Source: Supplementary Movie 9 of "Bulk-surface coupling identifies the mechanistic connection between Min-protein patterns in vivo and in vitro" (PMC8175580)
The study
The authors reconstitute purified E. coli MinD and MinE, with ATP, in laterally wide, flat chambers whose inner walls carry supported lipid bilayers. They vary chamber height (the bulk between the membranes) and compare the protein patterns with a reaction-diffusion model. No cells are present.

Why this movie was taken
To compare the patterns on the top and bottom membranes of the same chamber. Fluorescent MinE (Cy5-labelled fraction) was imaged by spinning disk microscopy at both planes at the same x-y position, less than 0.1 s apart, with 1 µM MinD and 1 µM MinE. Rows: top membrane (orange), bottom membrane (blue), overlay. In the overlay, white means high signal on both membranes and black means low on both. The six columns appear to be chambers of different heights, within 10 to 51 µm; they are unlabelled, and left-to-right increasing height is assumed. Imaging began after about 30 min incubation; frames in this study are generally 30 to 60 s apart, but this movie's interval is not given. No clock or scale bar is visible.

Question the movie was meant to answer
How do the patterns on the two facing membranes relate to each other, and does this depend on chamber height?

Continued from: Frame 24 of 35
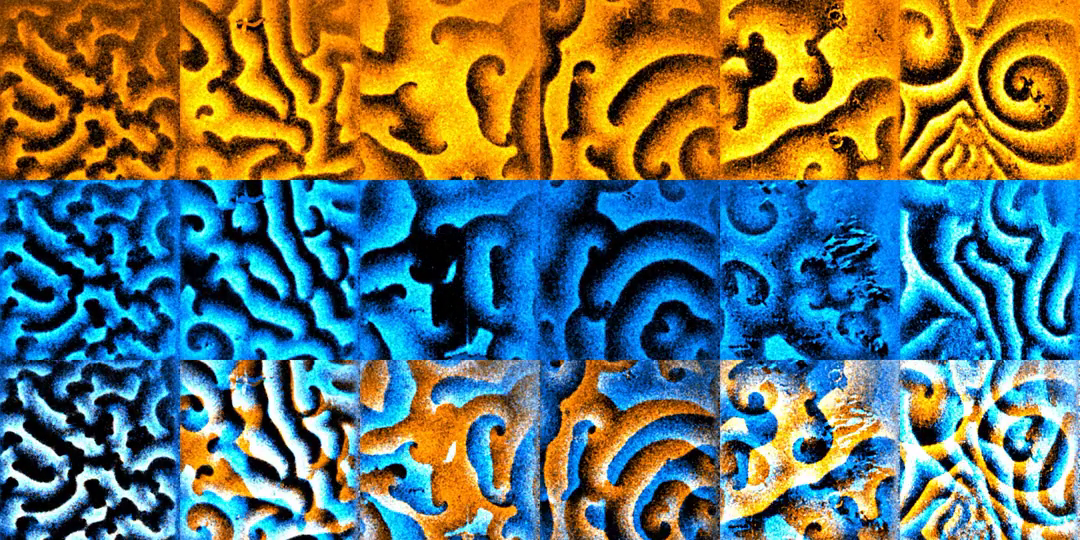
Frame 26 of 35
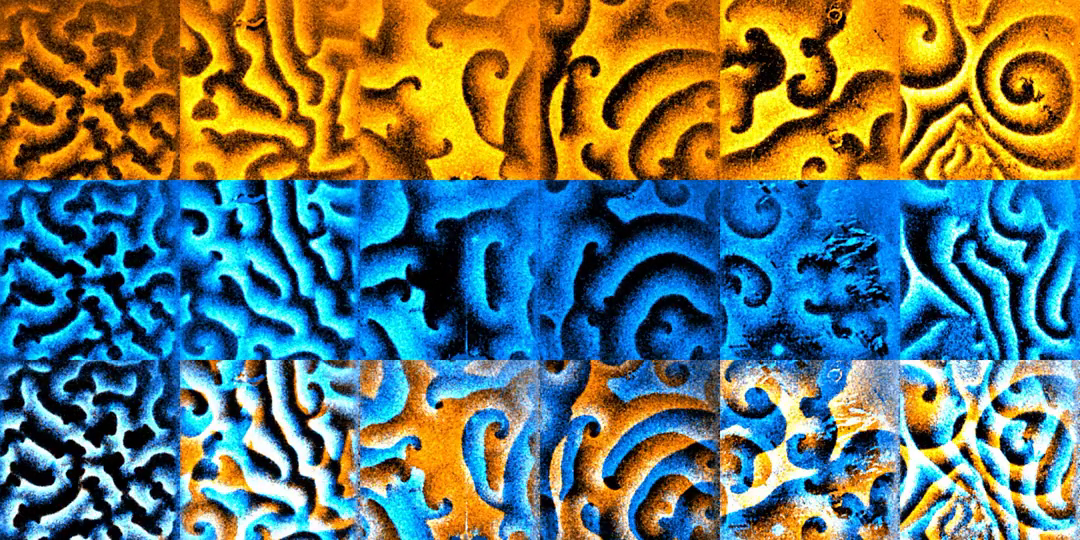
The third chamber's bottom membrane ends its second emptying and starts to reload, repeating what it did about fourteen frames ago. The last MinE-rich sliver vanishes first, then the lower remnant shrinks away, and graded MinE signal spreads into the emptied area from its margins while small hooks remain at the free ends of its fronts. The centre stays empty under a loaded top, again fitting slowed rather than blocked rebinding. On the top, two depleted areas beside this centre merge across the MinE-rich strip between them, mostly over MinE-rich bottom membrane, so this removes another in-phase strip.

In the fourth chamber, top-membrane fronts squeeze a MinE-rich strip to a narrow sliver. Its overlay signal is partly high on both membranes, so its loss would again remove an in-phase patch. In the fifth, the top's depleted patch and hook grow toward each other, without strict opposition below. The shallowest chamber's membranes still rearrange together, and the tallest's spiral turns over unrelated bottom bands.

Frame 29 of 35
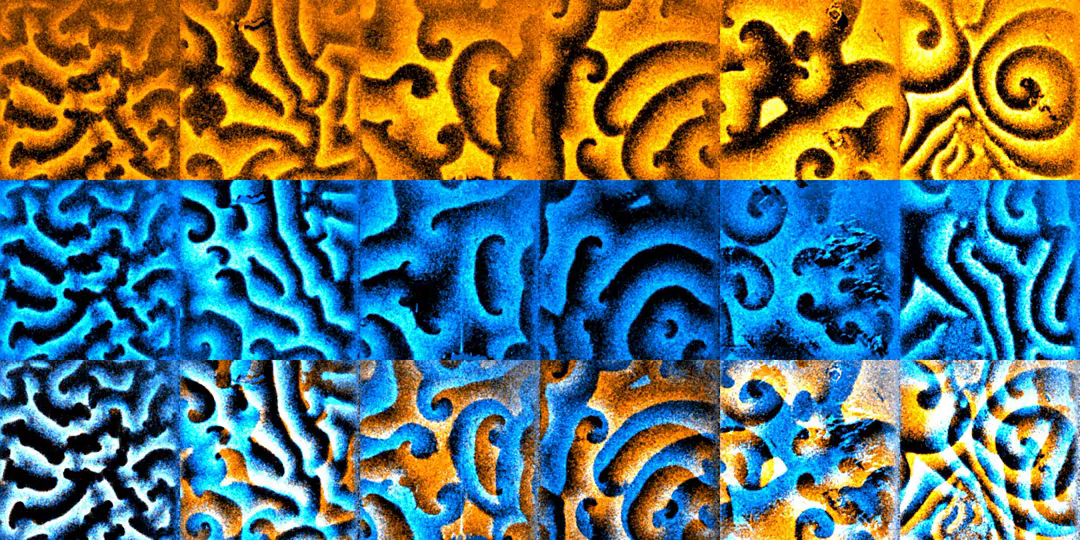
The third chamber is entering its second handover. On its top membrane, both depleted hooks swell, and the lower one reaches the crescent, while graded MinE signal spreads into the facing bottom centre. The last empty patch below still lies under loaded top membrane. The same configuration appeared about fifteen frames ago, at the borders of the same centre, so the local alternation now recurs with a consistent period. Trade of protein through a shared bulk would give this, but a steady period by itself does not require it.

In the fourth chamber, the top's trapped sliver disappears and leaves a broad empty band largely opposite MinE-rich bottom membrane; converging fronts also shrink an upper island on the bottom.

The fifth chamber's top unloads again as its depleted patches and lower front fuse. Much of the emptied area faces MinE-rich membrane, but so does the enclosed MinE-rich island, so opposition remains incomplete. The shallowest membranes stay matched; the tallest show no consistent registry.

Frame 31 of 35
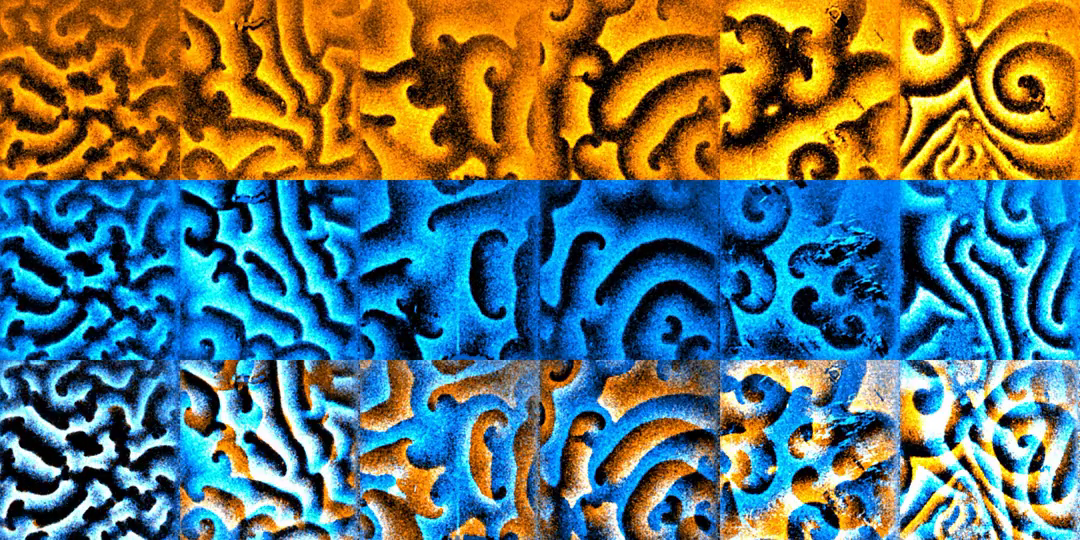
The third chamber has almost completed its second handover. On the top membrane the upper hook joins the crescent, the last MinE-rich remnant between them disappears, and the merged front leaves a broad emptied area. The facing bottom centre meanwhile reloads almost throughout, leaving small hooks and an irregular empty remnant that still lies mostly under MinE-rich top membrane. A similar stage occurred about fifteen frames ago, so both halves of the swap now recur. Uncoupled membranes with equal periods would also keep their phase for two cycles, so recurrence alone is weak evidence; the close opposition across most of the field is what favours exchange through the bulk. The bottom's kidney-shaped depleted area still faces a MinE-rich top island.

In the fourth chamber, the bottom's trapped upper island vanishes and its surroundings start refilling weakly under loaded top membrane. Top fronts join, breaking up the MinE-rich corridor between them, with opposition largely preserved.

The fifth chamber's enclosed top island shrinks to a speck over MinE-rich bottom membrane. This removes an in-phase patch, although converging fronts alone could do it. The shallowest membranes stay matched, and the tallest remain out of consistent registry.

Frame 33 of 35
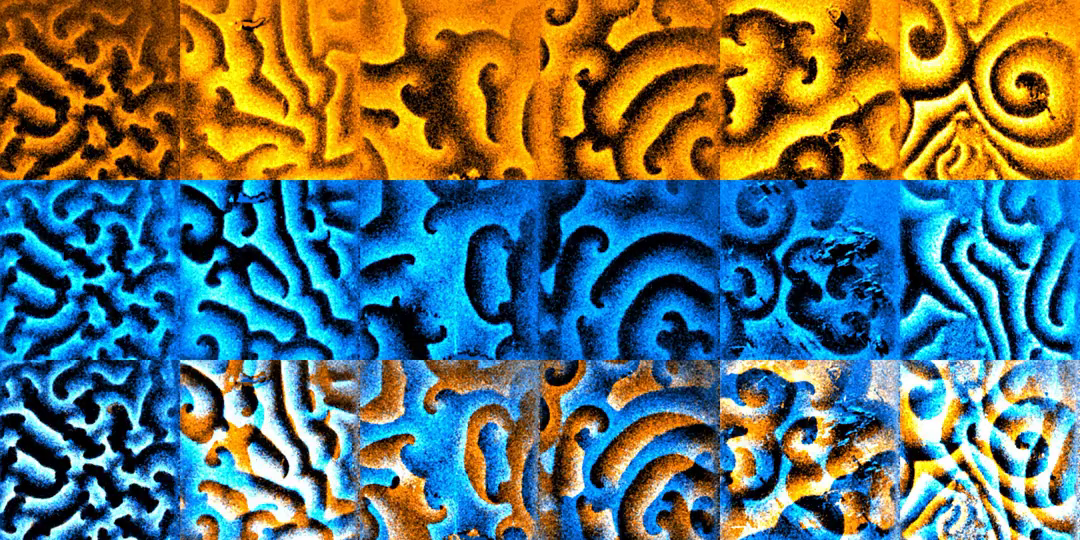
The fifth chamber repeats a sequence seen about fifteen frames ago. On its top membrane the last MinE-rich speck vanishes first, then graded signal returns across much of the emptied area, over bottom membrane that is partly loaded and partly emptying. Meanwhile the bottom's spirals expand, and its neighbouring hooks merge into a scalloped depleted zone, much of it under MinE-rich top membrane. The top-first order noted earlier was therefore not a one-off, although opposition remains incomplete.

In the fourth chamber, small depleted cores grow and fuse inside the bottom's curved bands, again as about fifteen frames ago. Opposition is close in the upper bands but looser around these cores, perhaps because wave centres that sit at different places on the two membranes force mismatches nearby.

Close spatial opposition is stronger evidence for exchange than recurrence, and it is clearest in the third chamber, where nearly every loaded area faces a depleted one. Its top begins reloading gradually over a loaded bottom. The shallowest chamber stays matched, and the tallest remains out of consistent registry.

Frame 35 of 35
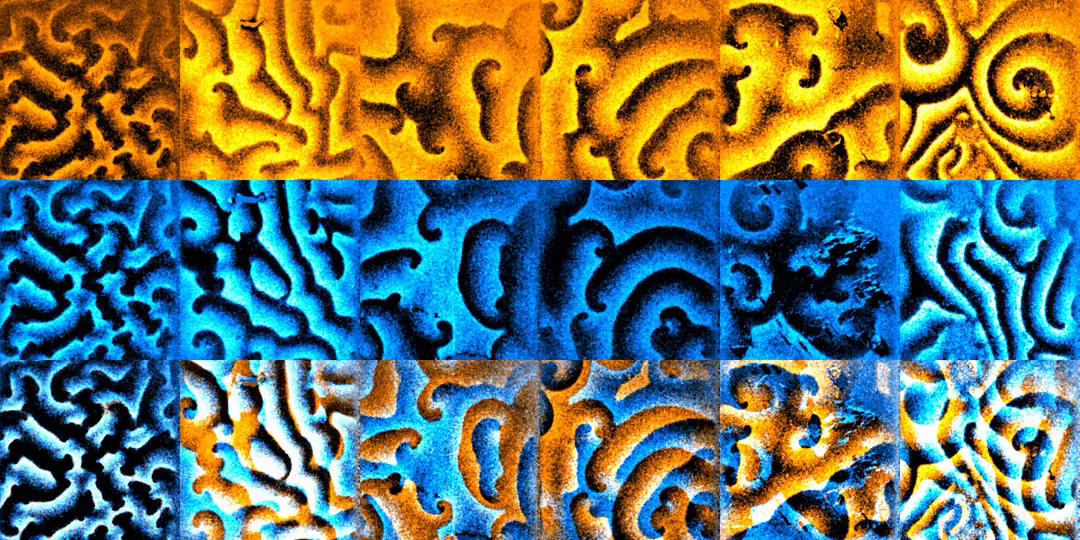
The fifth chamber's bottom membrane unloads for the third time, right after much of the top above it has reloaded. Its spiral fronts meet the scalloped front and consume the MinE-rich corridor between them, leaving a broad empty area mostly under loaded top membrane, as near frames 7 and 20. The surviving MinE-rich wedge below partly faces the top's emptied lower band. Over the whole movie this chamber's opposition is modest but more than shifted pairs of the same patterns give, so weak coupling is likelier than none.

In the fourth chamber, a bottom-membrane hook reaches the large arc, and the fused cores curl around a MinE-rich speck, with opposition largely preserved. The third chamber's top keeps reloading while the bottom's lower empty remnant refills.

Across the movie, the membranes go from matched, through a mixed patchwork, to mostly opposed, then poorly registered, if height increases as assumed. Membrane within 60° of exact antiphase covers about 81% of the third chamber, 62% of the fourth, 46% of the fifth and 36% of the tallest, where chance gives 33%. Probably a shallow bulk equalises both membranes, intermediate heights sustain vertical gradients that let them trade protein, and tall bulk weakens that exchange.

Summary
MinD binds the membranes with ATP and recruits MinE. MinE triggers hydrolysis, both proteins detach, and MinD reloads ATP in the shared bulk. In this movie MinE leaves along sharp moving edges and returns gradually behind them. With no clock, times are frame numbers.

The presumed shallowest chamber's membranes rearrange together in frames 1–35. The second stays a patchwork of matched and opposed areas. In the third, broad central areas swap: bottom empty under loaded top near frame 10, the reverse by 16–18, bottom empty again by 24–26, and reversed once more near 31. The local cycle lasts about fourteen frames, and over the whole field the opposition has no measurable lag. The fourth carries mostly opposed curved bands throughout. In the fifth, the bottom empties as or after the top reloads (near frames 7, 20 and 35), with incomplete opposition. The tallest keeps a top spiral turning over unrelated bottom bands. Exchange through the bulk probably links the membranes, but only MinE on the membranes was imaged.

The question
The facing patterns relate differently in different chambers: in phase in the first, mixed in the second, mostly antiphase in the third and fourth, weakly opposed in the fifth and without registry in the tallest. The mean top–bottom correlations are 0.94, 0.22, −0.57, −0.42, −0.13 and −0.03. Frames 1, 10, 18, 26 and 35 show this range. Frames 10, 18 and 26 show the third chamber's reversal, which excludes a fixed difference between membranes. Independent waves with equal periods could keep their phase, but would not match or oppose each other across a whole field; in the first five chambers the relation exceeds that of shifted, rotated or mirrored patterns. The membranes are therefore coupled, most plausibly through the bulk, which was not imaged. The study's simulations fit this: in a 14 µm bulk the vertical MinE gradient flips as the membranes alternate, whereas at 40 µm gradients fade before mid-height. The height question is answered only partly, because the height order is assumed and each column is one field over about two cycles.

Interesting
In-phase bands persist beside opposed areas in the second chamber (frames 10, 26, 35): about half the area is within 60° of in phase and a quarter within 60° of antiphase, in the same places in both halves of the movie. Both states may be stable at one height. The coexistence is clear; true bistability is only moderately likely, as slow relaxation could look similar. Longer movies, and slow height changes up and down to seek hysteresis, would test it.

In the third chamber, a broad area alternates between membranes while neighbouring bands travel (10–31). Vertical and lateral transport may sustain two modes side by side. I am confident of the alternation, less so of the cause. Making one membrane non-binding, or adding a crowder to slow bulk diffusion, should abolish the swap or change it.

The fifth chamber's bottom membrane has apparent defects, and its signal falls through the movie in loaded and empty areas alike, so its darker troughs by frame 35 need not mean deeper unloading. Bleaching, display scaling or protein loss could cause the decline. Defects might still anchor spirals, but I am unsure. A lipid dye, fixed scaling and deliberate photodamage to one membrane would help.

